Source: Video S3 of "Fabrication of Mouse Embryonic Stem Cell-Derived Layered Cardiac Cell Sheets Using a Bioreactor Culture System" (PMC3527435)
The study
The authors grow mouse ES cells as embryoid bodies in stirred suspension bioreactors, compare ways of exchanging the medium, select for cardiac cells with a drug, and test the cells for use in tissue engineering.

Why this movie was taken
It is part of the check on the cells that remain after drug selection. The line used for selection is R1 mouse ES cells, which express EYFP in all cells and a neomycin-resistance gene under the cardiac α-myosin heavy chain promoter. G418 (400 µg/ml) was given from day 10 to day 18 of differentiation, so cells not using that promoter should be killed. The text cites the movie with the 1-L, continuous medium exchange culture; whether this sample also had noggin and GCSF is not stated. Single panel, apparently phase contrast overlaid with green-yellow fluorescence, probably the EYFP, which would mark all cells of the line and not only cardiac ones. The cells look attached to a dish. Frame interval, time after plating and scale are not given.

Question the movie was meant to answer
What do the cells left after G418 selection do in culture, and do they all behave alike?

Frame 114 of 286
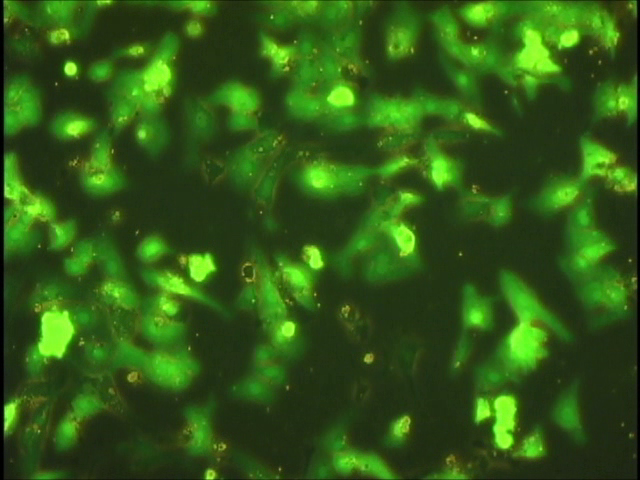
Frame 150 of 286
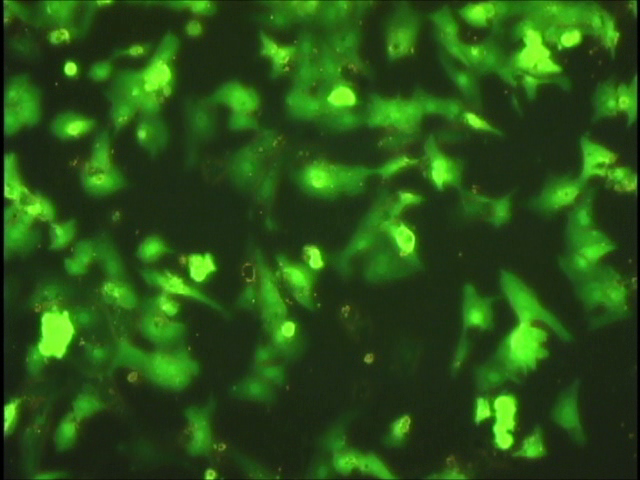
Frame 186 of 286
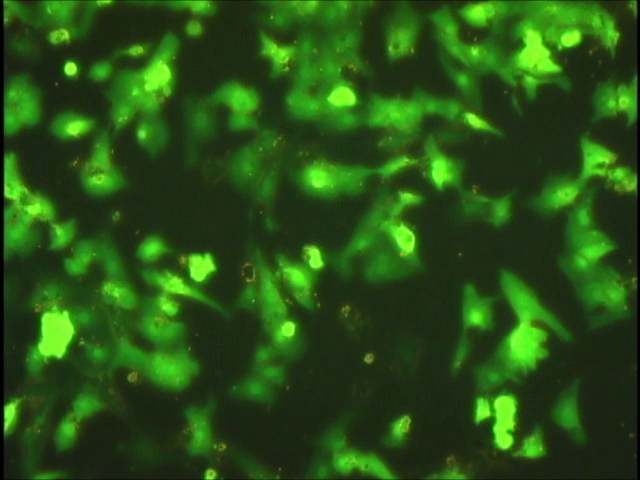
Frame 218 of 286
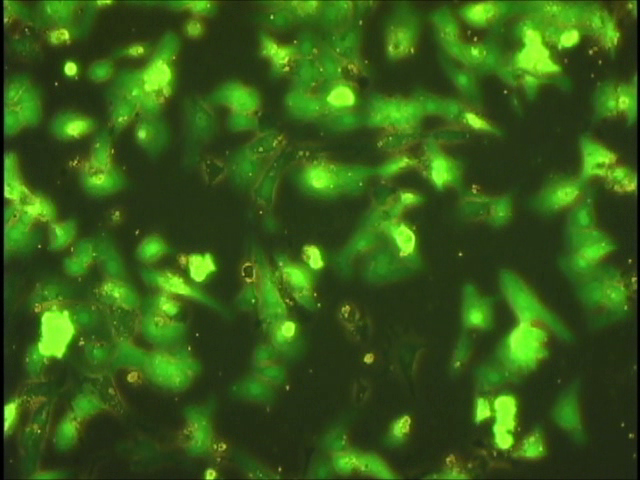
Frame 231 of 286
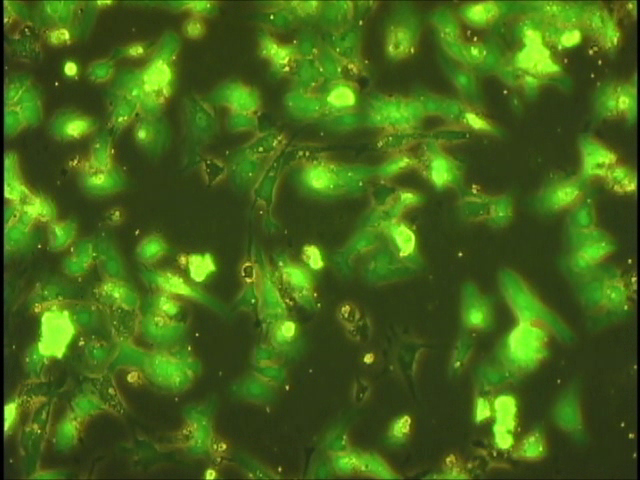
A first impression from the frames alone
Attached cells with almost no EYFP in a line meant to express it everywhere. When transmitted light is lowest, around frames 139 to 188, the thin, branched cell and several attached neighbours nearly vanish, while broad, flat cells stay clearly fluorescent. They are in the same places when transmitted light returns, so they had not detached. Background: EYFP should mark all cells of the line. Inference: transgene silencing, leakage from dying cells, or cells from outside the line. The branched cell also shows no twitch, so loss of EYFP and lack of beating coincide at least once. If silencing can reach one transgene, the stability of the resistance cassette in the same cells also becomes a question.

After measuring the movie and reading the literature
A few attached cells glow only weakly
In one field of drug-selected heart cells whose line should glow yellow-green throughout, 5 of 45 hand-marked cells were below a quarter of the typical brightness, including a branched cell that is dim but not dark; why is untested, and lack of beating is no clue because 14 of 18 brighter cells tested also barely moved.

What would decide the cause comes first: thickness, anti-EYFP, genotype, viability and a cardiac stain in the same cells. None can be had from this movie.

The movie dims transmitted light to a steady minimum around frames 150-186, leaving mostly green signal. Nothing drifts. A branched cell by the gap nearly disappears then and returns in the same place and shape, as the first reader said.

It is weak, not empty: a soft green patch covers its body. With a margin to catch blurred light, it gives about 14% of the total light of an isolated cell of nearly equal area, and about 37% of a smaller thin neighbour whose value is inflated by adjacent light. Blur spreads light but does not remove it, and simulated blur would dim the narrow neighbour more, so focus alone is a poor account. Thickness remains open.

Among 45 hand-marked cells, 5 were below a quarter of the median and 7 below half. Suspected dim cells were included on purpose, so this is not a rate. Two of the five look shrunken or refractile, and their remaining light is red and green in nearly equal parts, as scattered light would be. The branched cell and a triangular one at 214,165 are the clearest low cases; a third is cut by the frame. The low cells are somewhat separate from the rest, which counts against a smooth spread.

The link to beating fails. The branched cell is still and a 0.28-pixel twitch would have been seen. But 14 of 18 brighter cells tested were nearly still too, and one of 6 dim cells reached 0.24 pixel in one of three segments. A cruder tile test pointed weakly the other way but was unreliable.

I infer truly low EYFP in a few cells, by ordinary variation or partial silencing. Leakage suits the shrunken cells better. Cells from outside the line are not excluded, though Methods use fibroblasts only for sheets. Nothing measured bears on the resistance cassette.

The paper calls the line ubiquitously EYFP-positive and I found no score of EYFP per cell. Figure 5C shows selected YFP-positive cells; wider stains in 4E and 5B omit YFP; Figures 1, S1 and S3 do not bear on it. The other three movies have no fluorescence. Partial reporter loss is known in mouse ES derivatives and human iPS cardiomyocytes. This is at most a small further example from one field; in this line EYFP brightness should not be used alone to count cells.

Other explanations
1. Thin, small-volume or differently focused cells with normal EYFP concentration (about 20% as the main cause). For: spread, flat shape; widefield light adds through thickness. Against: the blur and total-light tests and a narrow neighbour about four times brighter. A seven-fold thickness difference would be needed against the equal-area cell; phase darkness gave no usable thickness estimate (-8.6, -10.7, -4.0, 1.8).
2. Leakage from dying cells (about 10% for the branched cell, more for the small and vesicular ones). For: fragments and refractile cells nearby. Against: body spread and unchanged to the last frame. No viability marker.
3. Cells from outside the line, feeder or fibroblast (about 10%). For: branched, still shape; 86% troponin-positive leaves a minority unstained. Against: Methods mention fibroblasts only for sheets and no feeder; residual green, unless autofluorescence.
4. Drift, detachment or saturation: under 1%; measured and excluded.
Link between low EYFP and no beating: not supported. Five of 6 dim and 14 of 18 brighter cells are nearly still, and one dim cell may move (0.24 px in one of three segments).

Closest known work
Nearest opened: PMC2254385 (passages read). Mouse ES cells stably carrying EGFP: under 50% of drug-selected cells positive with some vectors, fewer after differentiation, about 50% with one CAG vector. Same: reporter-negative cells despite drug selection. Differs: Flk1 mesoderm, flow cytometry, other vectors, reporter selected directly.
PMC7401084 (passages read): human iPS lines with CAG reporter at AAVS1; silencing during cardiac differentiation, 98.93% to 1.3% in one clone. Differs: human, targeted locus, far stronger.
Abstract only, not opened: PMC11803382, PMC10876724 (silencing in human iPS cardiomyocytes), PMC1896009 (over 92% purity after alpha-MHC-puromycin selection).
What is left as new: only that a few dim cells are visible in this line after alpha-MHC-neo selection, in one field, without a cause.

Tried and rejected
Tile comparison of motion with fluorescence: rank correlation -0.11 (p 0.012, 554 tiles). Taken at face value, dim tiles move slightly MORE (45% of the dimmest fifth above 0.2 px, 33% of the brightest), against any link of low EYFP with stillness; discarded because empty gap tiles give spurious motion (e.g. 430,365: 0.82 px). The 14-px tile maxima in a check were also noisy (branched cell up to 1.33). Phase darkness as a thickness proxy failed. Texture-mask areas (13.5% below 10 levels at the strictest threshold, up to 36% at the loosest) include halos and background, so are not cell counts. Bleaching as the cause is unlikely: bright cells stay flat through the minimum. The whole-box motion test cannot see small local twitches in any cell, and the three beaters were chosen because they moved.

